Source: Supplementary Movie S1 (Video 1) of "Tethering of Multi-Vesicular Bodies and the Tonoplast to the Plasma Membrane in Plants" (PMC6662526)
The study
The authors express fluorescent proteins in leaf cortical cells of the plant Nicotiana benthamiana and use confocal microscopy to study how proteins that bind different membranes are arranged near the cell surface.

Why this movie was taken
It compares an engineered fusion protein with a membrane marker in the same living, uninfected leaf tissue. Leaves were infiltrated with Agrobacterium carrying the two constructs and imaged 3 days later. Red: Hrs-2xFYVE-tagRFP-StRem1.3, which joins a domain that binds the lipid PtdIns(3)P, a red fluorescent protein, and a remorin that binds the plasma membrane. Green: AtDMP1-GFP, an integral membrane protein used as a marker mainly of the tonoplast (vacuole membrane) and also of multi-vesicular bodies. Single merged panel. The methods give 0.97 s per frame for time-lapse movies; no clock is printed. Printed scale bar 5 µm.

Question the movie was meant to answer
Where is the green membrane marker relative to the red fusion protein, and does this arrangement change over time?

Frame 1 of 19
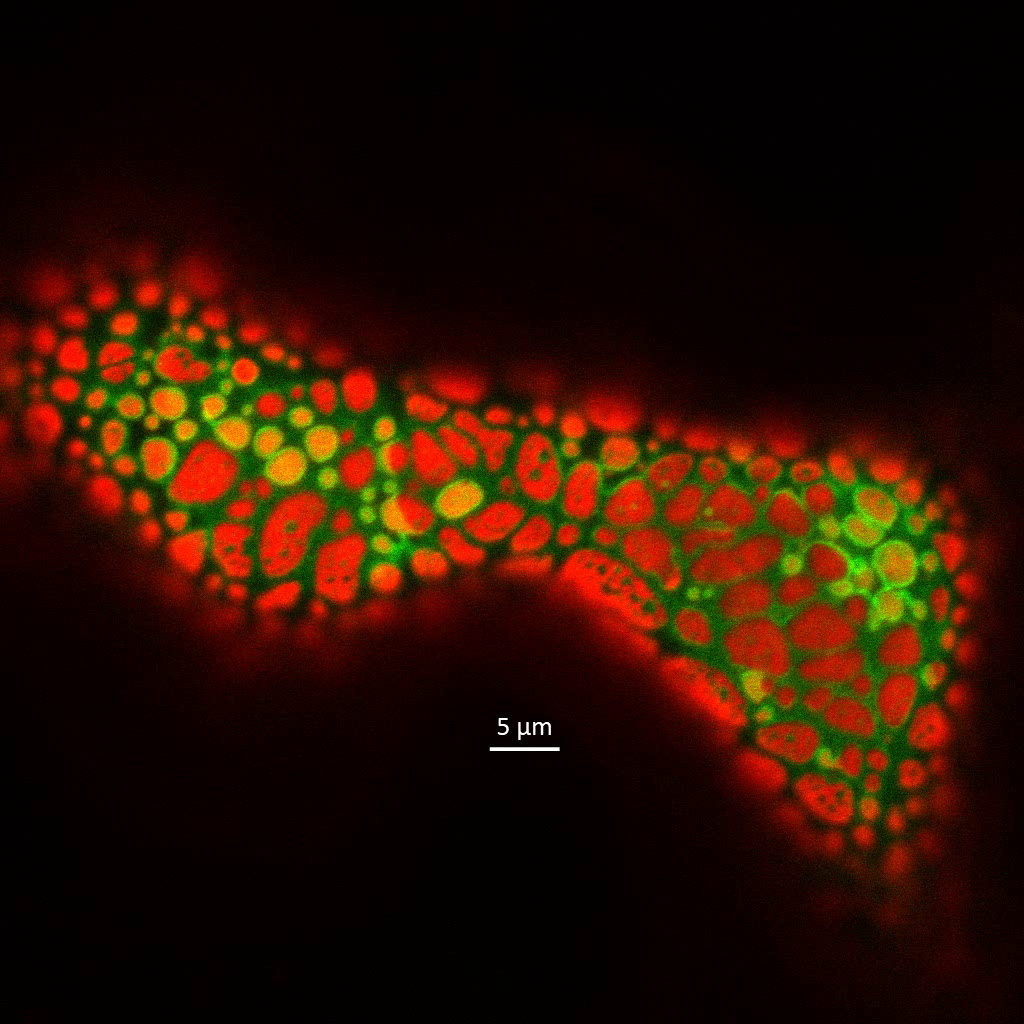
We are looking at the outer cortex of a leaf cell, where a thin layer of cytoplasm separates the plasma membrane from the tonoplast around the large central vacuole. Normally remorin anchors to the inner face of the plasma membrane, whereas PtdIns(3)P is found mainly on endosomes, multi-vesicular bodies and the tonoplast. Hrs-2xFYVE-tagRFP-StRem1.3 carries both binding domains, so it could bridge the two membranes and hold them together. AtDMP1-GFP tests where the vacuolar and multi-vesicular body membranes lie around such contacts.

The fusion protein has already gathered into a mosaic of sharply bounded domains, from under a micrometre to several micrometres wide. AtDMP1 fills the lanes between them, where the fusion is scarce, and is weak inside most large domains, some of which also have small gaps in the fusion. This suggests that the bridge makes tight contacts that exclude the marker, though clustering within a single membrane could look similar.

The exclusion is not universal: many smaller, rounded domains carry both proteins, often with an AtDMP1 rim, and one patch is divided sharply into a double-labelled part and a fusion-only part. The double-labelled domains are probably multi-vesicular bodies or small vacuole-derived compartments docked at the cortex. The coming frames will show whether these arrangements persist.

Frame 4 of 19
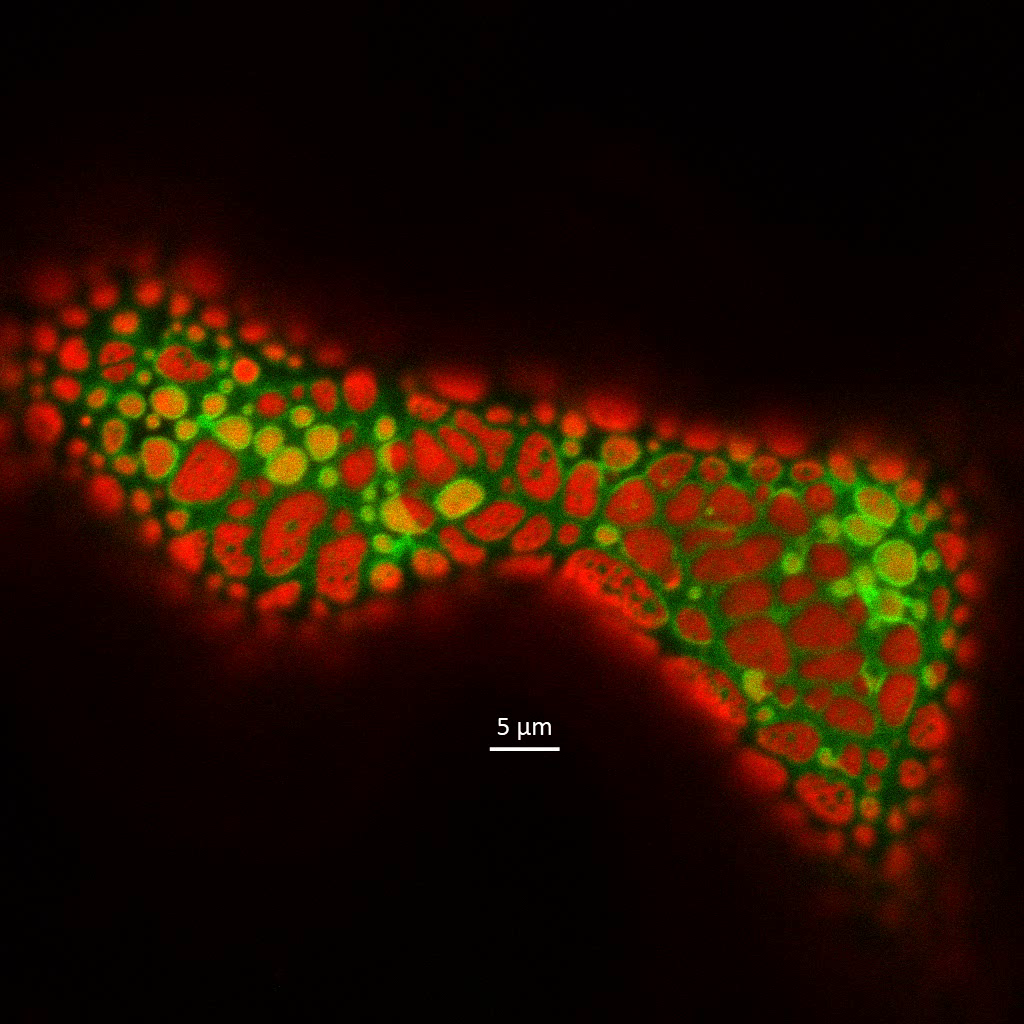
The fusion-protein domains hold still while AtDMP1-bearing membrane moves around them and beneath at least one. Over about 3 s the mosaic keeps its outlines and its small gaps, so the domains behave like anchored contacts. In the half-double-labelled patch, however, AtDMP1 creeps roughly 0.4 µm toward the fusion-only side, raising its share of the domain from a little over two-fifths to nearly three-fifths behind a boundary that stays sharp. The membrane under a fixed domain can therefore probably advance.

The lanes are livelier. A bright, branched AtDMP1 accumulation appears within about a second at a junction among double-labelled domains and stays there, and another appears farther along the cell between fusion-only domains. Their speed suggests cytoplasmic membrane carried by streaming through channels between the contacts, although membrane rising into the focal plane would look similar.

A small domain near the narrow neck of the imaged region, which first showed mainly the fusion, has also become double-labelled by this frame without shifting position. An AtDMP1-bearing compartment has probably arrived beneath it and been captured, fitting the earlier docking idea, but one domain does not prove it.

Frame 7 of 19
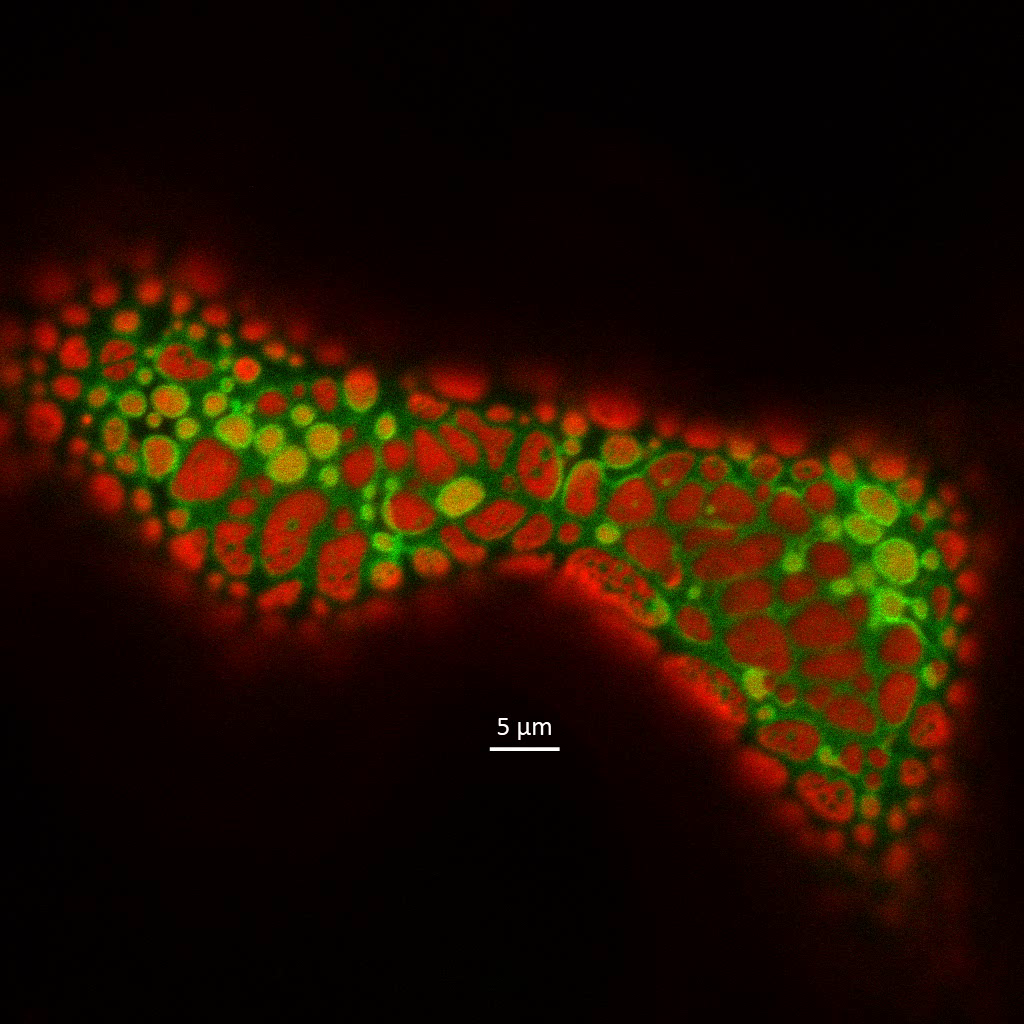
AtDMP1 leaves two fusion-protein domains within about a second, while the fusion protein stays in place. Until frame 6 the marker is still gaining ground: it covers about three-fifths of the half-double-labelled patch, and its strip in a smaller divided domain beside it widens to more than half. By frame 7 both are almost wholly fusion-only, with AtDMP1 reduced in the patch to a thin crescent along one side. That two neighbours fill slowly and then empty together suggests one AtDMP1-bearing membrane lay beneath parts of both and abruptly slid away, detached or was remodelled. Merging with an AtDMP1-poor compartment, diluting the marker, could look similar.

The reverse also occurs: an oval domain near the edge of the imaged region, fusion-only until now, gains AtDMP1 and a rim over roughly its inner third to half without moving.

So the fusion domains are probably stable plasma-membrane platforms whose inner membrane partner can be exchanged, and the internal boundary in a divided domain marks the edge of that exchangeable membrane. Meanwhile, the bright AtDMP1 accumulations in the lanes keep shifting and changing shape.

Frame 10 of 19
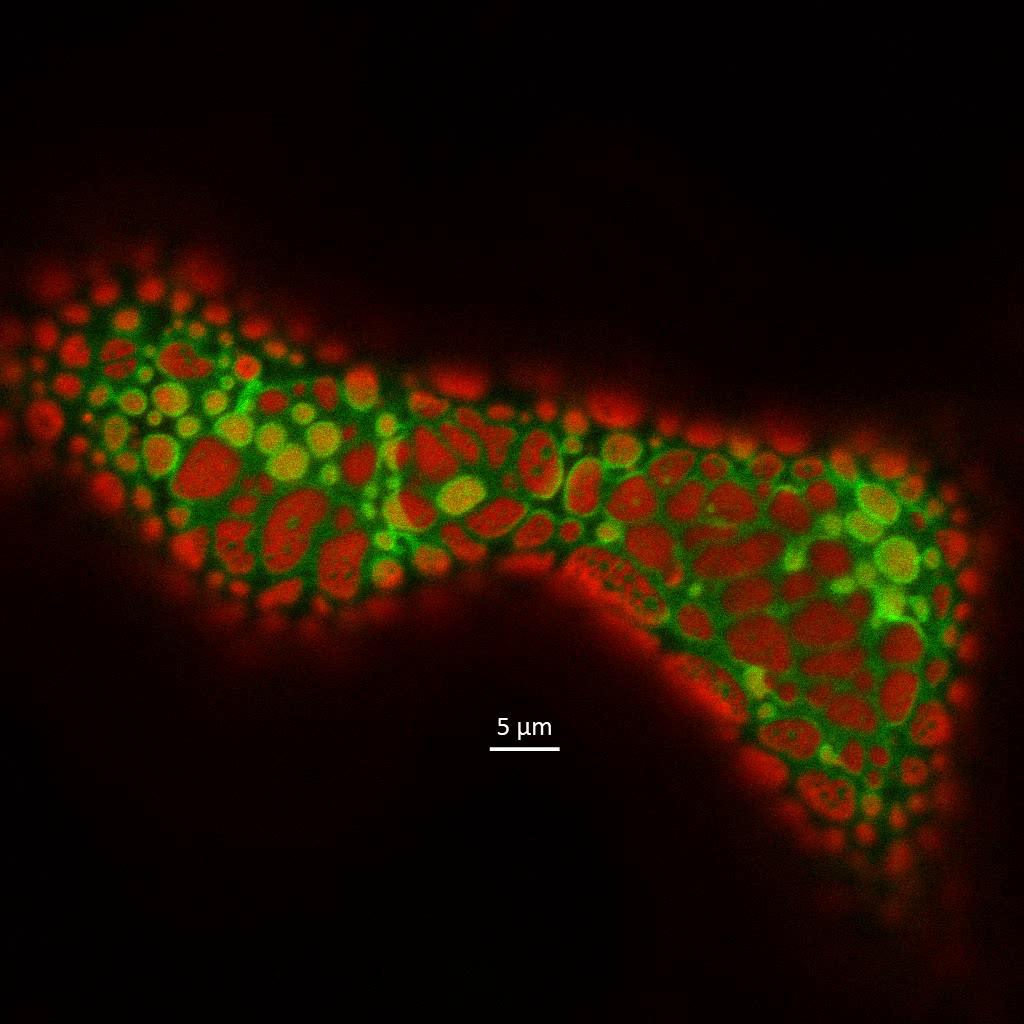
AtDMP1-bearing membrane spreads back beneath the same two neighbouring fusion-protein domains it left by frame 7. In the larger one, the thin crescent widens step by step from the same side, advancing roughly 1 µm in about 3 s, until the domain is again divided sharply into double-labelled and fusion-only parts. The smaller neighbour gains a marked strip on the side facing the same lane, while the fusion protein in both keeps its outline.

This paired return as an advancing front favours one shared membrane sliding under fixed platforms, and makes dilution by fusion with an AtDMP1-poor compartment less likely. The moving boundary may be where this membrane meets another, AtDMP1-poor one, perhaps the tonoplast with the marker squeezed out. The return is slower than the loss.

Farther along the cell, the junction accumulation draws out into a curved strand around a fusion-only domain, then becomes shorter and straighter, probably pulled by streaming or actin. Most other domains keep their labelling, so exchange is local.

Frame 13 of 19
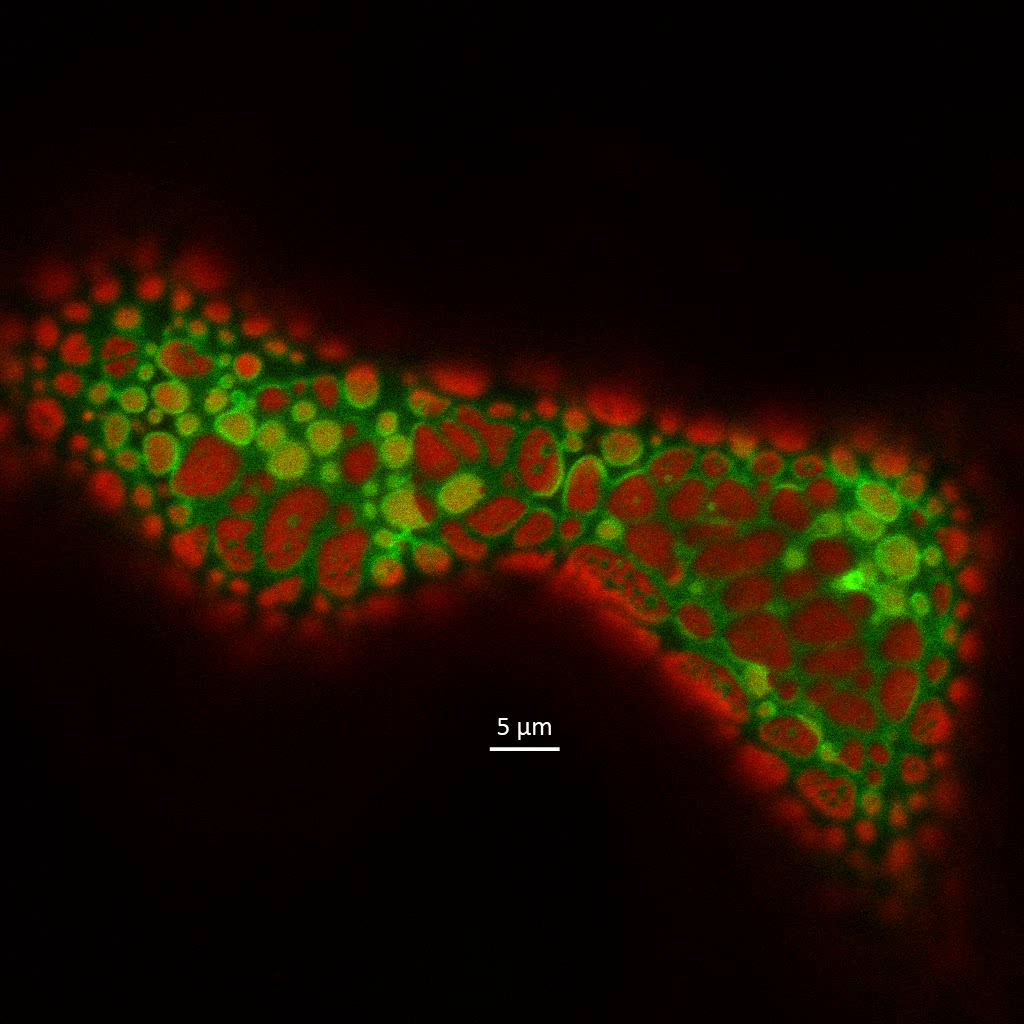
AtDMP1-bearing membrane completes its return beneath one fusion-protein domain and nearly does so beneath the other. The smaller neighbour goes from a marked strip to fully double-labelled within about a second, while in the larger patch the front keeps advancing from the same side, leaving only a fusion-only sliver at the far edge. Both fusion outlines hold, so the membrane beneath is changing, not the platform. Their different pace weakens the idea of a single sheet moving rigidly; two compartments, or one spreading unevenly as new contacts zip up, would fit too. The sharp front argues against marker simply diffusing in. On the patch's other side, a double-labelled oval domain shows a small fusion-only notch at its far end, so AtDMP1 may be starting to leave there.

In the broad end of the cell, AtDMP1 membrane condenses into a very bright body at the edge of a double-labelled cluster and shifts a little under 2 µm toward the lane beside fusion-only domains, probably carried by actin-based streaming around the contacts. The junction strand at the other end shrinks. Most other domains keep their labelling.

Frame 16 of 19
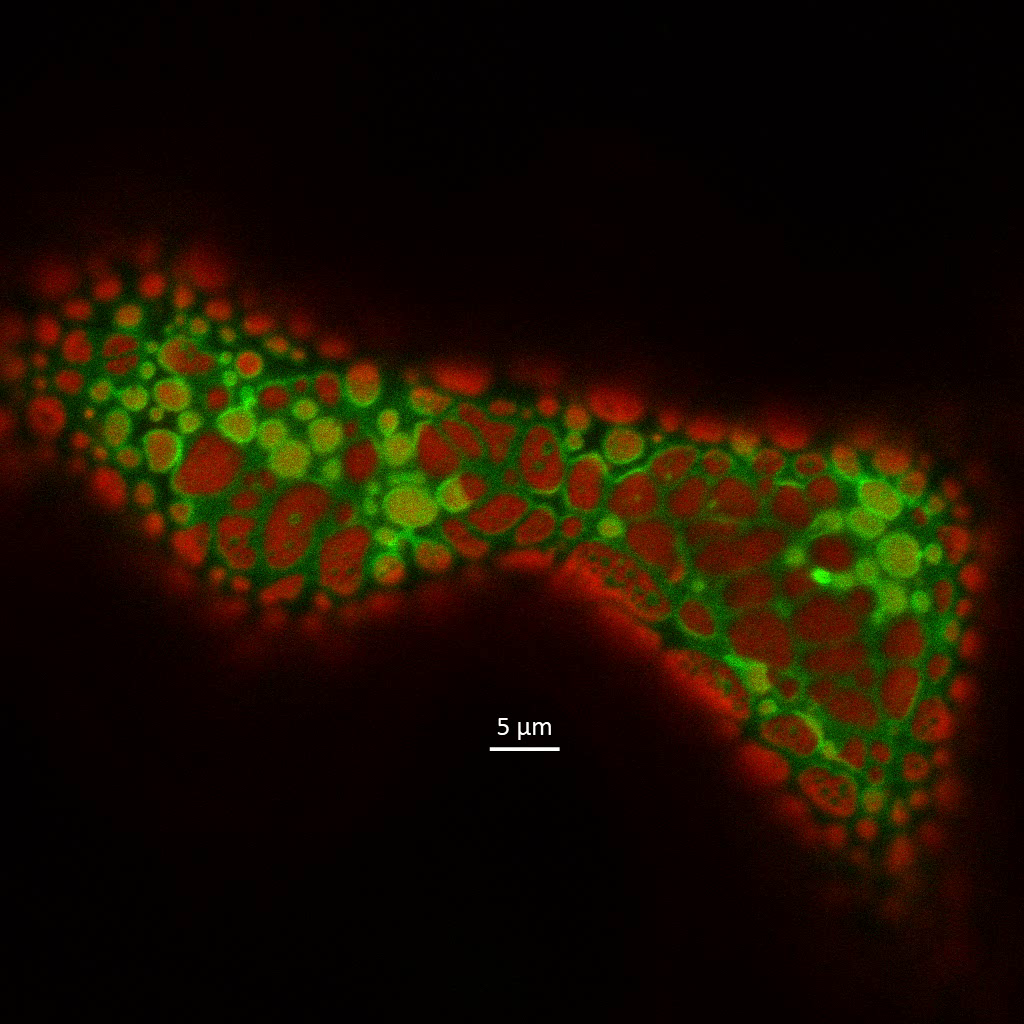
AtDMP1-bearing membrane now leaves the oval domain on the far side of the divided patch while it finishes filling the patch. The patch loses its last fusion-only sliver between frames 15 and 16 and is then double-labelled throughout; the small neighbour that emptied and refilled with it stays fully double-labelled. The oval's fusion-only notch grows slightly at frame 15, then AtDMP1 withdraws behind a sharp boundary from nearly half the oval by frame 16. What remains lies on the side facing the patch, so one compartment may be sliding from under the oval toward the patch, although separate compartments would look the same. The fusion outlines hold throughout.

In the cell's crowded end, where domains are small, one domain loses all its AtDMP1 within about a second at frame 14 and becomes fusion-only, so small contacts can switch completely.

In the broad end, the bright AtDMP1 body pauses at frame 14, then moves another 2.5 µm or so between fusion-only domains. It looks ring-like at frame 15, suggesting a hollow compartment or folded membrane rather than a solid aggregate. Nearby, a double-labelled body extends a tapered AtDMP1 process along its lane, probably drawn out by streaming or actin-based pulling.

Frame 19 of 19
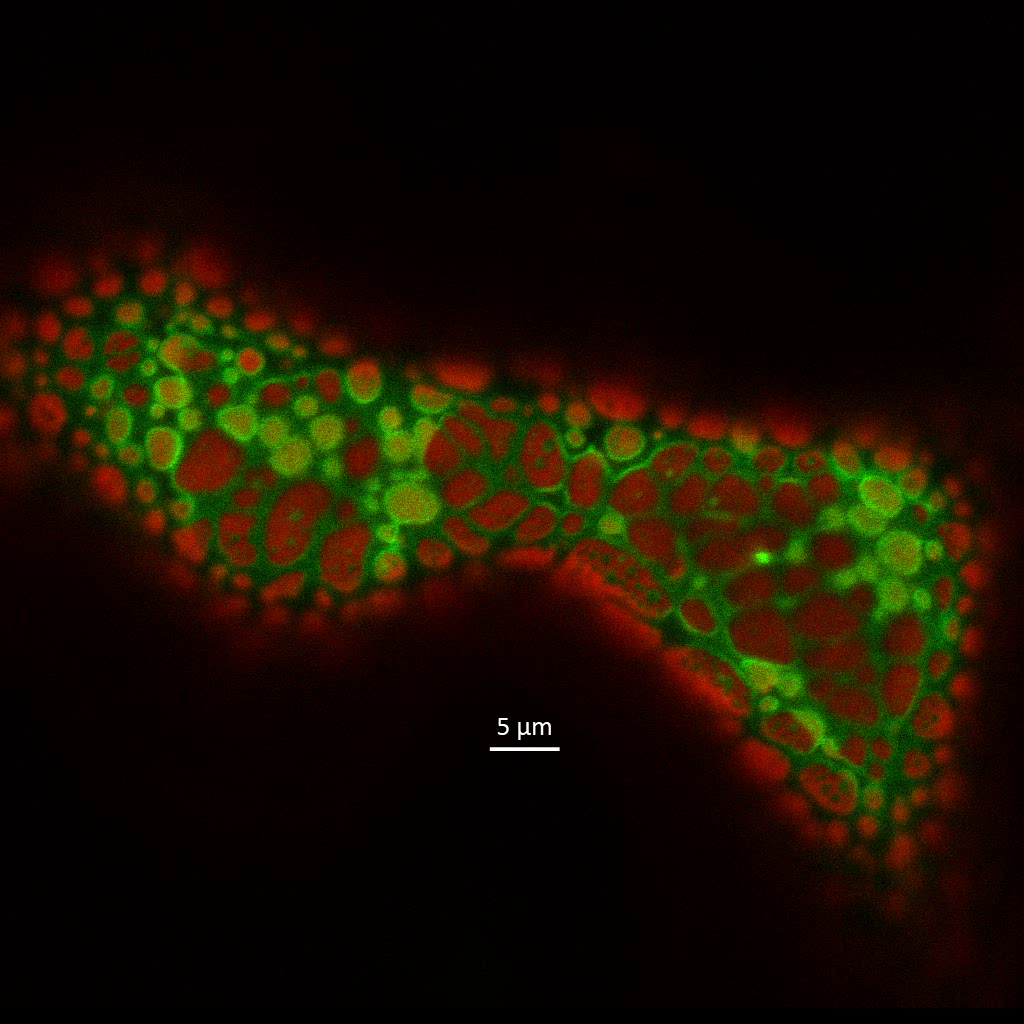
AtDMP1-bearing membrane finishes withdrawing from beneath the oval domain. It shrinks to a strip within about a second and is gone by frame 18, while the large patch and its original small neighbour both stay double-labelled. The oval's fusion outline persists, so the platform outlasts its marked partner. At the same time AtDMP1 enters a formerly fusion-only domain beside the small neighbour behind a sharp front, covering over a quarter of it by frame 19.

The opposite exchange also occurs along the lane in the broad end. AtDMP1 outlines a small fusion-only domain and has filled it by frame 18. The adjoining divided domain loses some AtDMP1 at frame 18, as a process stretches along the lane, and regains more than it lost at frame 19, as the process shortens; membrane was perhaps drawn out and then returned. The bright AtDMP1 body travels another 4–5 µm, about 3 µm in the first second and then more slowly, becoming smaller. Those speeds fit myosin-driven traffic in this species (about 0.6–3 µm/s; PMC4591342), and the shrinkage may be partial loss from focus.

Over these 18 s, AtDMP1 mainly borders the fusion domains but also occupies some of them. The fusion mosaic is nearly static, while its membrane partners probably exchange locally within seconds.

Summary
Remorin binds the plasma membrane and FYVE binds PtdIns(3)P, so the fusion protein probably ties inner membranes to the cell surface. It forms a mosaic that keeps its layout for about 17.5 s, apart from a slow drift of the whole field (about 0.8 µm). AtDMP1 fills the lanes between domains but also lies within many smaller, rounded ones.

In one divided patch and a small neighbour, AtDMP1 first gains ground, then is mostly lost within about a second by 5.8 s (frame 7). It re-enters behind a sharp front: the neighbour is filled by frame 11 and the patch by 14.6 s (frame 16), and both stay filled. An oval on the patch's other side empties between frames 13 and 18, while a domain beside the small neighbour starts to fill. A bright AtDMP1 body moves along the lanes late on, probably by actin-driven streaming. The movie shows a stable platform whose inner partner membrane is probably exchangeable.

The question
AtDMP1 lies mainly around the fusion domains, in the lanes and as rims, and is weak within most large domains. A substantial minority of domains carry both proteins (frame 1). The mosaic persists, but labelling of individual domains changes within about one to several seconds: loss in frame 7, return in frames 8–16, and loss from the oval in frames 13–18.

The movie answers the location and timing clearly at this resolution. It only partly explains them: one optical plane cannot show whether AtDMP1 is beneath the fusion, which compartment carries it, or whether membranes touch. There is no tether-free control in this movie. In the paper's companion z-scans, AtDMP1 is fairly even at the cortex without a tether. With a different PtdIns(3)P–remorin tether, it forms rings and soluble protein leaves small dark patches, which fits tight contacts. The fusion signal fades by about half, so I rely on the AtDMP1 signal and sharp boundaries rather than merged intensity.

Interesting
1. As the oval empties between frames 13 and 18, its remaining AtDMP1 lies on the side facing the large patch, which fills. One compartment may slide between neighbouring platforms. Confidence is low to moderate: the timing fits, but transfer is not seen. Photoactivating AtDMP1 under one domain, with fast z-stacks, would test it.

2. Labelling boundaries within a domain stay sharp as they move, including a new one in a formerly fusion-only patch by frame 19. In the divided patch, filling takes seconds but the loss at frame 7 takes one frame, as if membrane zips on slowly and detaches abruptly. Two different membranes may meet under one platform. Confidence is moderate. AtDMP1 overexpression itself remodels the tonoplast into bulbs in this plant (PMC3438137), so the marker may contribute. Tonoplast-specific and multi-vesicular-body markers, electron microscopy and FRAP could separate these from lipid phases.

3. Small gaps persist in several fusion domains with little change in number, and a few appear to contain AtDMP1. They could be trapped cytoplasm or untethered membrane held within a contact; the movie gives no clear sign that they drain. Confidence is low, because dimming and focus could hide gaps. Super-resolution imaging with a cytosolic marker would test this.

